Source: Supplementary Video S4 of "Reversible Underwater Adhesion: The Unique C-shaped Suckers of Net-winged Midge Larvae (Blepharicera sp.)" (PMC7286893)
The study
The authors examine how larvae of Blepharicera sp., collected from streams in Taiwan, hold on to surfaces under water with six ventral sucker discs, using light and electron microscopy, centrifuge tests and filming of larvae.

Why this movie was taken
To make the fluid around a sucker visible during attachment and detachment behaviour. Red ink was used as a staining fluid and recorded with a CCD camera on a stereomicroscope. It is a single colour view; red or pink shows ink, with no fluorescent marker. The round disc is one sucker. From inside out the paper names a central hole, wrinkled surface, inward setae and outer fibers; the gap in the rim, at left, is called the nick. Other body parts are unlabelled. No clock or scale bar is visible; the paper gives a sucker radius of about 195 µm. Frame interval is not stated.

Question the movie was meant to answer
Does fluid move into, out of or around the sucker, and if so where and when?

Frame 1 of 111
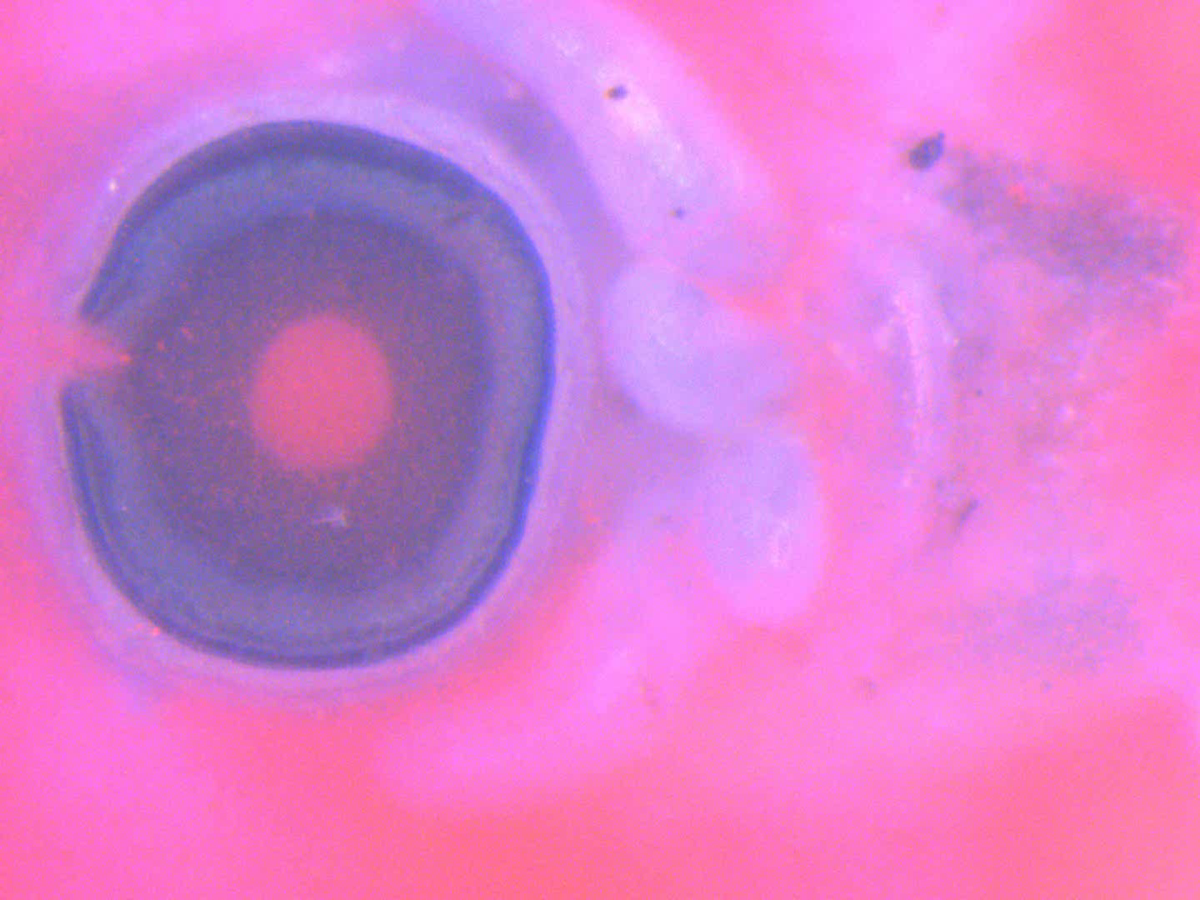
A net-winged midge larva holds itself in fast streams with six ventral suckers, and one is seen here face-on, probably through the transparent surface it stands on. The flexible cuticular disc makes the contact: its outer fibers form the rim, with inward setae and a wrinkled surface further in, around a central hole leading to a deeper chamber. In other blepharicerid larvae, muscles pull a piston up inside this chamber, lowering the pressure while the rim keeps water out, and separate muscles open a notch in the rim to let water in and release the grip. The nick is probably that notch. The ink tests whether fluid crosses the rim, passes through the nick or moves through the central hole as the sucker works.

At present the disc lies broad and flat with an unbroken rim except at the nick, which suggests close contact, though one frame cannot prove suction. Ink already fills the central hole, so the chamber probably holds stained fluid, while the surrounding disc stays dark, consistent with only a thin fluid film beneath it. Ink also forms a wedge in the nick, ending short of the hole. Scattered ink specks lie between them, perhaps marking an earlier leak, but no flow direction can be read yet.

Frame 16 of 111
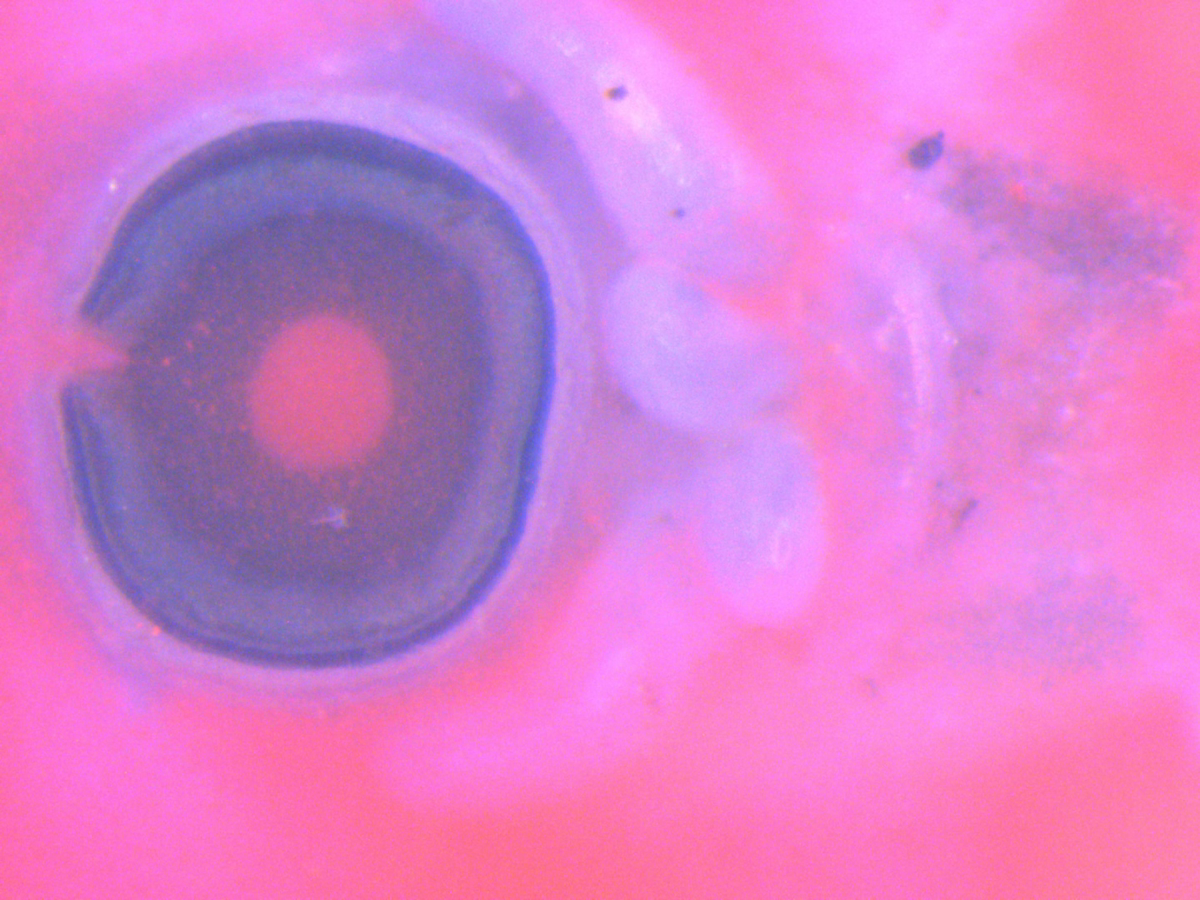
A slow leak is running beneath the sucker, from the nick inward. A small ink speck that sat at the tip of the wedge in the nick leaves it and travels about 30 µm by the paper's sucker radius. Two specks farther in also advance, by about 20 and 13 µm. The disc, the hole and a pale mark beside it shift by less than a micrometre, so the specks move through the fluid under the disc rather than riding on it. In another blepharicerid, Hapalothrix, the disc's spines touch glass only by their tips (PMC8565926). A similar arrangement here would leave a thin water film for such a flow.

The farthest of these specks veers slightly off the line to the central hole, a first hint that fluid spreads out beyond the nick. The likely driver is lower pressure in the chamber, though a slow piston rise would look the same. The wedge itself does not lengthen, the nick does not part and the hole's ink is unchanged, so the leak is narrow and the sucker has not begun to release.

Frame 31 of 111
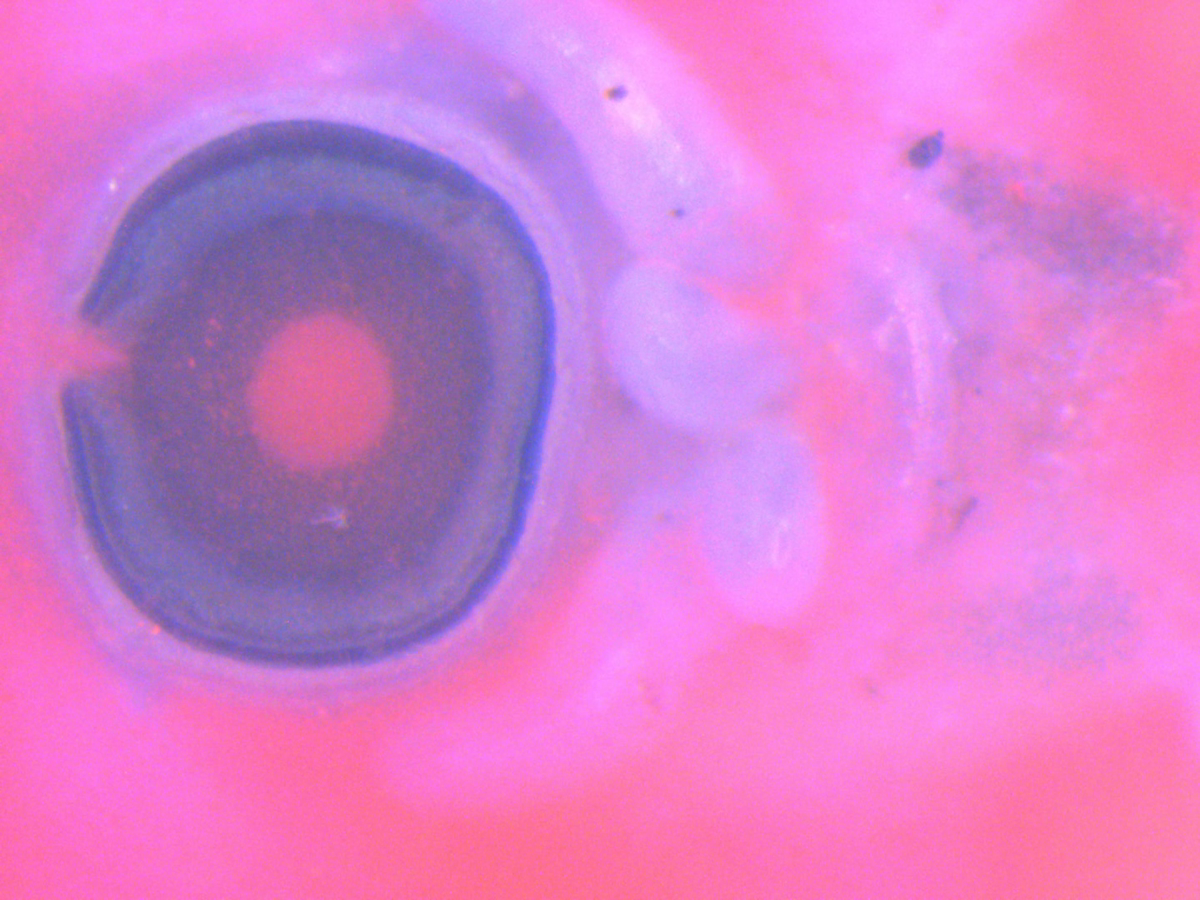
The leak beneath the sucker continues inward, but its ink specks slow as they leave the nick. The speck that came from the nick advances about 19 µm, down from 30, while the rim, hole and the pale mark beside the hole stay within about a micrometre. The two specks farther in advance less, about 16 and 9 µm, and the farthest keeps veering away from the line to the central hole.

Fluid entering at one point and spreading through a thin film would behave this way, because its speed falls as it fans out. Drag on the wrinkled surface could also slow the specks. Lower pressure in the chamber is still the likely driver, though slight piston movement could do the same.

The ink wedge does not advance and the hole's ink is unchanged, so the nick is not opening and the leak must be small.

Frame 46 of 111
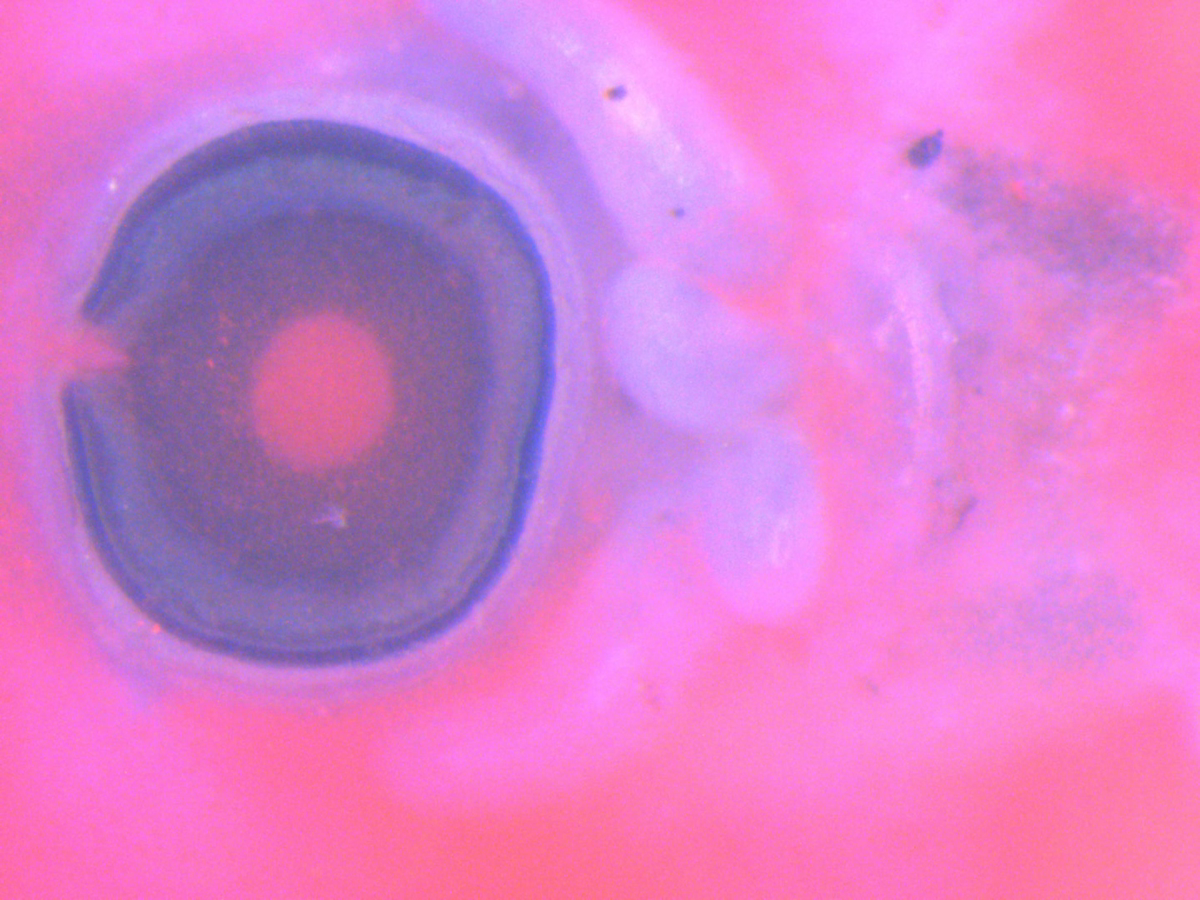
The slow leak beneath the sucker continues, and the specks now trace how it spreads. The ink speck that came from the nick creeps about 14 µm closer to the central hole, less than before, while the rim and the pale mark shift by no more than about a micrometre. It never reverses, which argues against a pumping piston. A sustained pressure difference drawing fluid in fits better, although a slow, continuous piston rise would look the same.

The specks ahead advance about 11 and 7 µm, so the rear speck is catching up in distance from the nick. The group does not simply bunch, though: the specks keep spreading sideways and are swinging into an arc around the nick. This favours a narrow source spreading beneath the disc over specks merely jamming on the wrinkled surface.

The wedge in the nick does not advance and the ink in the hole keeps its strength. The nick therefore remains shut to bulk flow, and the disc is probably still gripping despite the seepage. No speck has yet entered the hole, so movement into the chamber remains inferred.

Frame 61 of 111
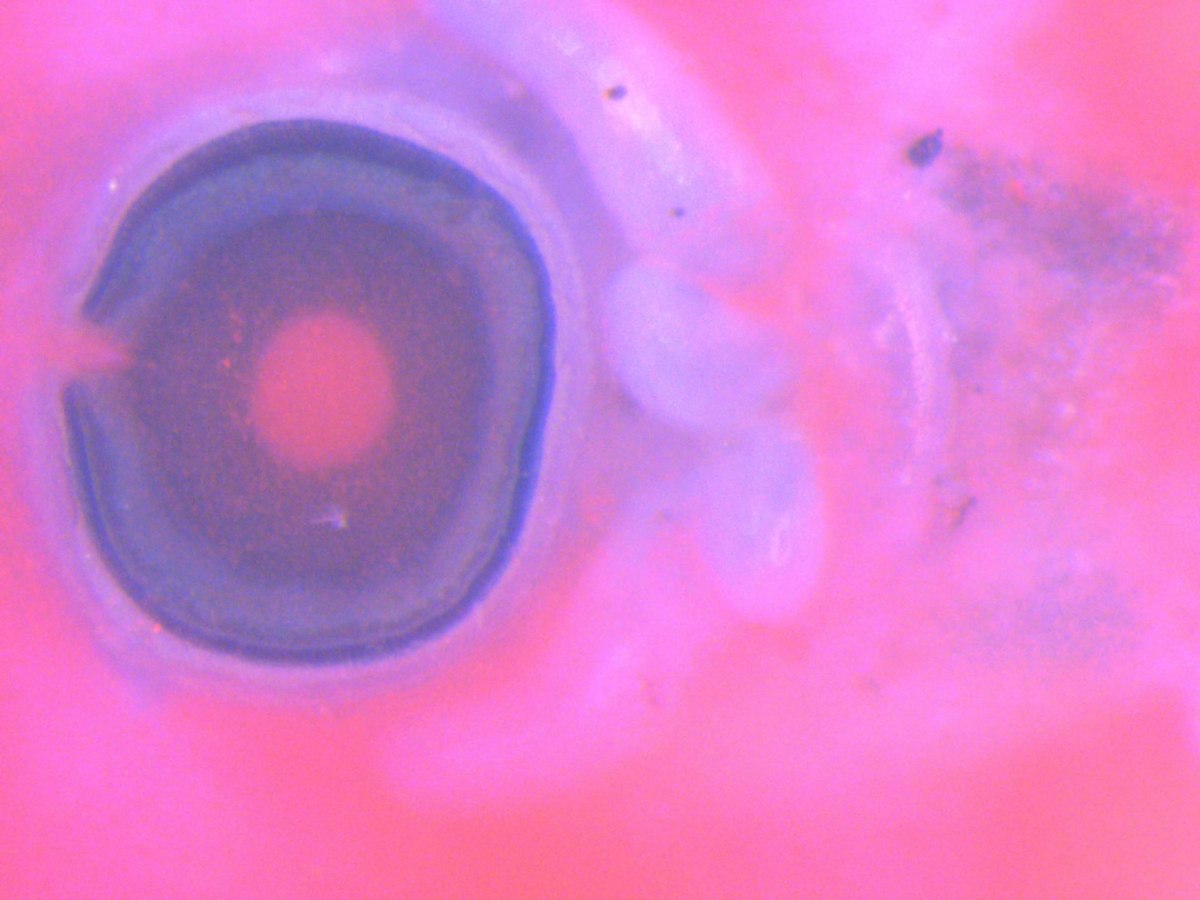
The inward seepage continues, and the nick is now seen feeding it. The tip of the ink wedge draws out a faint thread, which parts from it, leaving a new small speck about 20 µm inside the nick by the end of the interval. A little ink therefore slips past the nick's inner end and is carried in beneath the disc, much as the first speck left the wedge earlier. The nick's sides do not part, which argues against active opening for release; a small lapse in the seal is more likely.

The first speck moves another 12 µm or so inward without reversing, and those ahead move about 8–10 µm, now close to the level of the hole's margin. The steady advance still fits lower pressure in the chamber, though a slow piston rise remains possible. The rim shows no break, and no speck can be seen entering the hole.

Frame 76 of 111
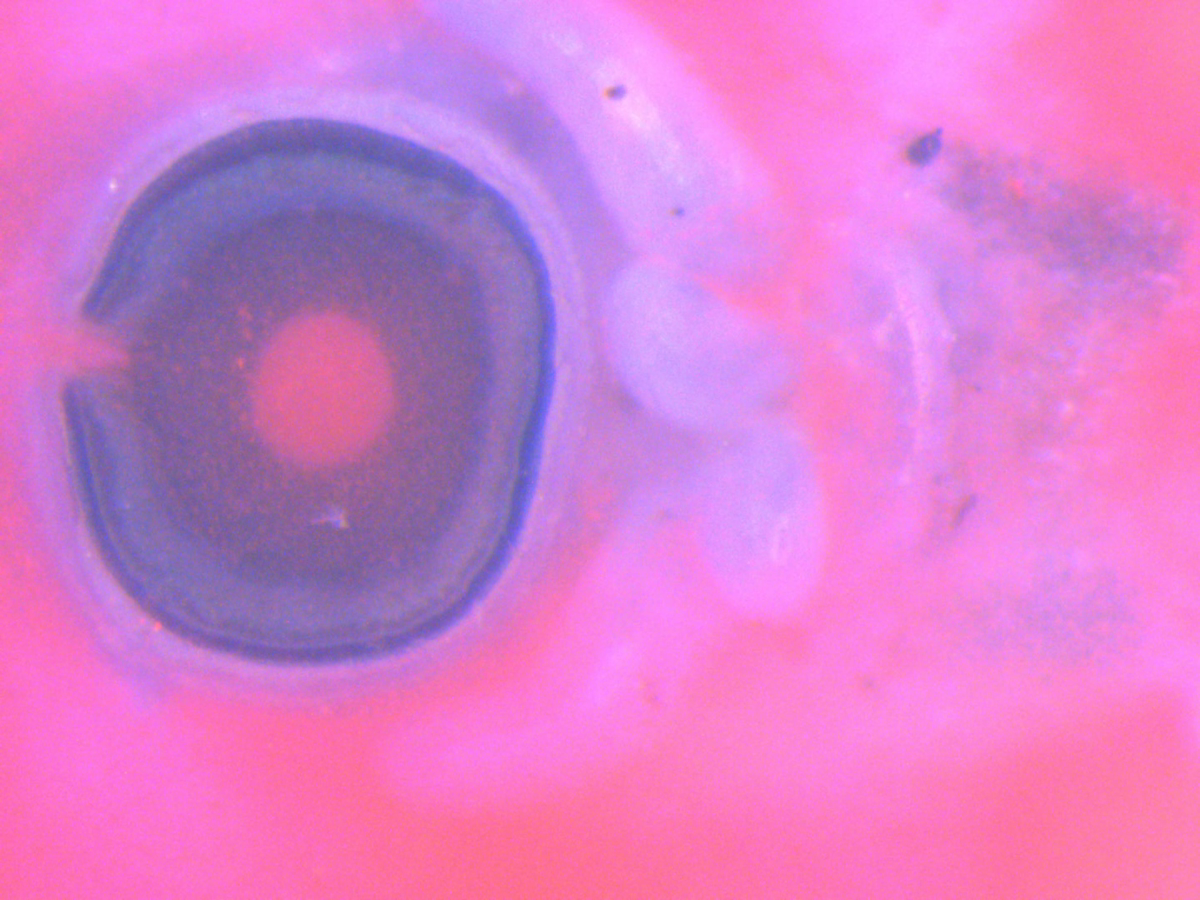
Fluid is still seeping inward from the nick, and two ink specks at different distances now show what sets their speed. The first speck moves only about 10 µm closer to the central hole, after roughly 30, 19, 14 and 12 µm in earlier intervals, and its neighbours move about 8 µm. The new speck, much nearer the nick, covers about 21 µm, almost as fast as the first one crossed the same stretch. Speed therefore depends mainly on distance from the nick, and a fading leak can explain only a small part of the slowing.

This fits fluid spreading from a narrow entry through a film of fairly even depth: the square of the first speck's distance from the nick has grown at a nearly constant rate since frame 16. Flow converging evenly on the hole should instead accelerate, so the specks show the source at the nick more clearly than suction at the hole. The nick does not widen, no stream of ink follows the new speck, and no speck visibly enters the hole.

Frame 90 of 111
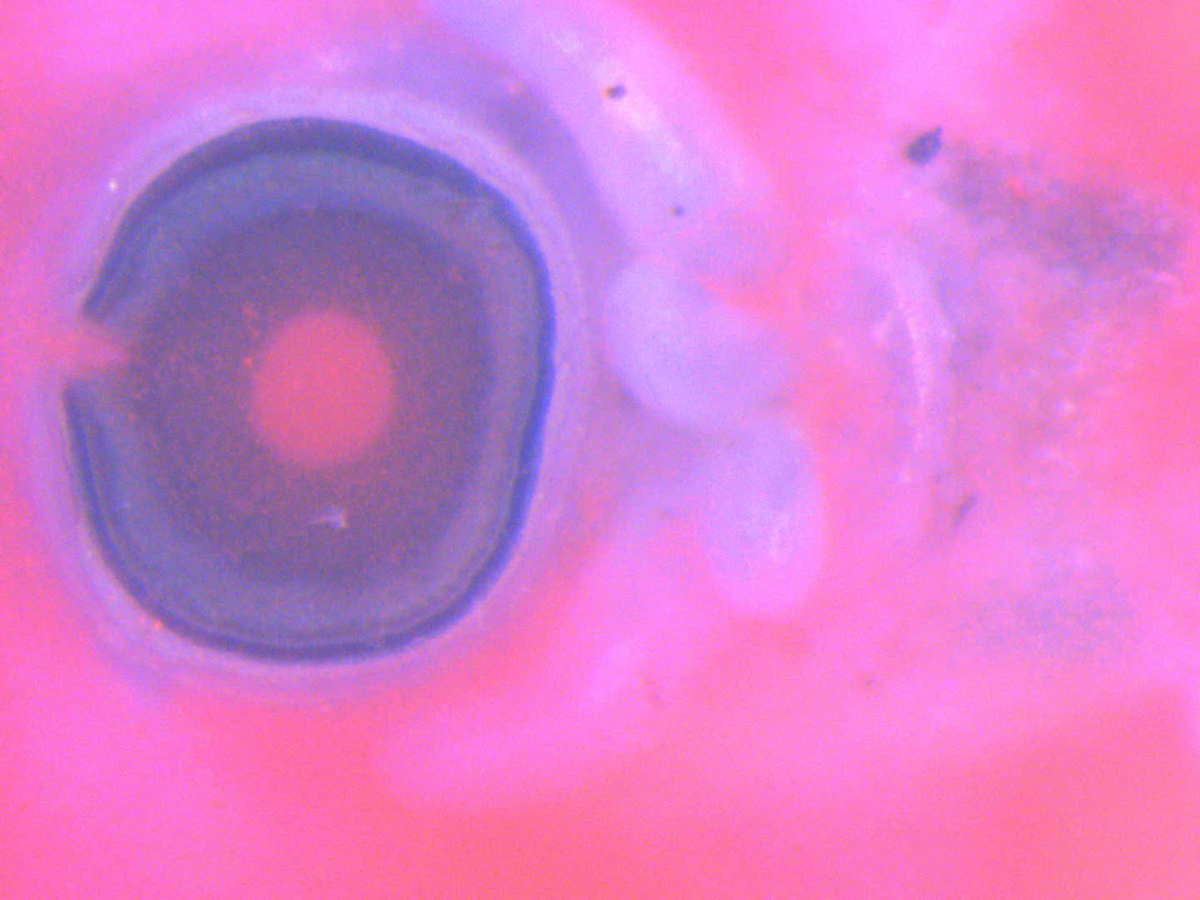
The sucker keeps its grip posture while the inward seepage brings the leading ink speck almost to the edge of the central hole. That speck advances about 7 µm and its neighbours about 5 µm, still without reversing. The second speck, nearer the nick, covers about 12 µm, but the first crossed the same stretch in roughly four-fifths of the time. The leak has therefore probably weakened a little, on top of the slowing expected as fluid fans out from the nick.

The disc, hole and surrounding body have meanwhile drifted together by about 4 µm since the start, while the pale mark has moved about one. The mark is probably not part of the disc, and the larva may be sliding very slowly over the surface. This drift is far too small, and mostly crosswise to the flow, to explain the specks' travel.

The ink wedge neither lengthens nor widens, and nothing suggests that the larva has begun opening the nick to release. With the speck still outside the hole, passage into the chamber remains unproven.

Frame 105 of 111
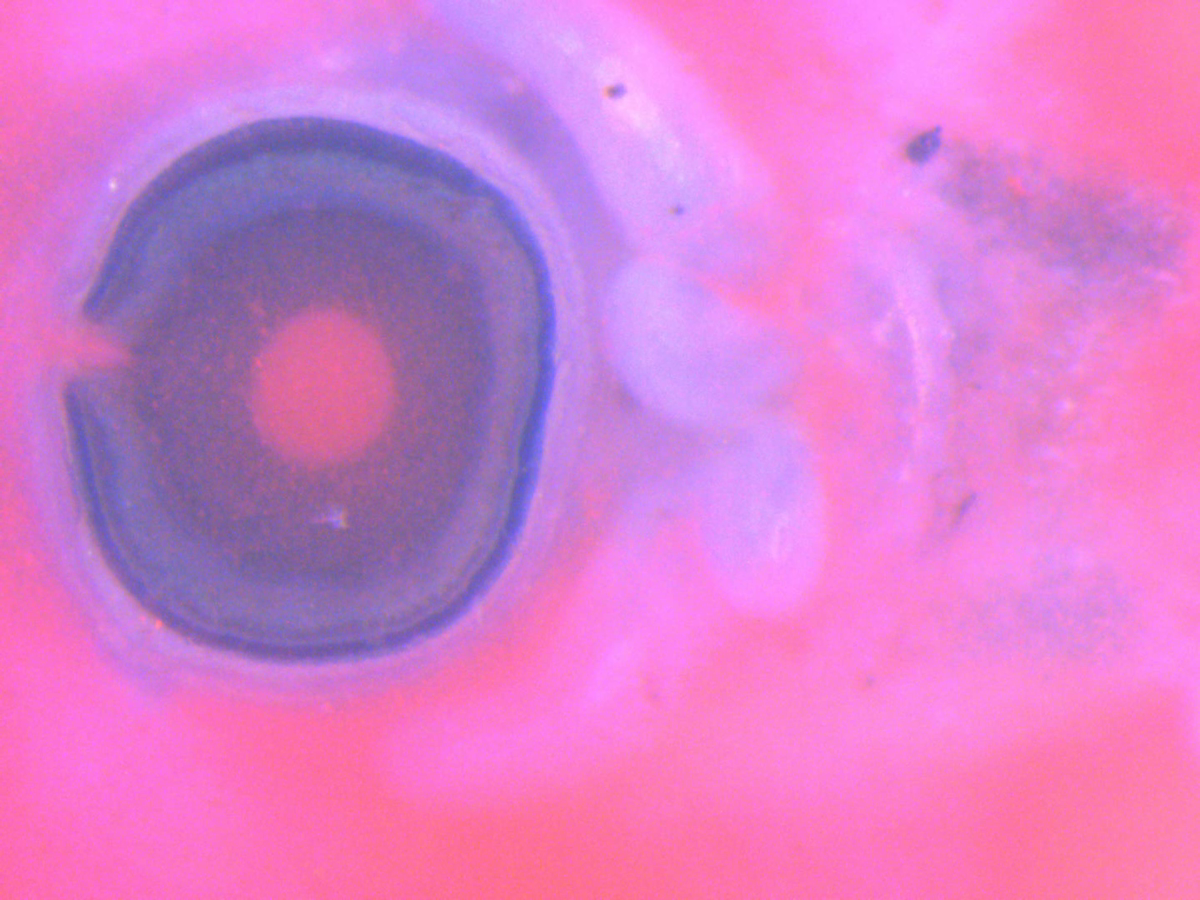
The slow seepage beneath the sucker now carries the leading ink speck onto the margin of the central hole. The speck creeps inward by about 7 µm without reversing, and its neighbours by about 6–7 µm. It overlaps the hole's edge and barely stands out against the ink there, so it may be starting to enter, or may be passing across the opening in the film next to the surface; full passage into the chamber cannot be seen.

The second speck follows with another 11 µm, and a further faint speck advances just inside the nick. All keep about the pace of the last interval for their positions, so the leak persists at a steady, slightly reduced rate. Lower pressure in the chamber remains a likely driver, though a slow piston rise would look the same.

The ink wedge does not lengthen and the nick does not open, so the larva shows no sign of releasing. The sucker probably tolerates this small leak while gripping.

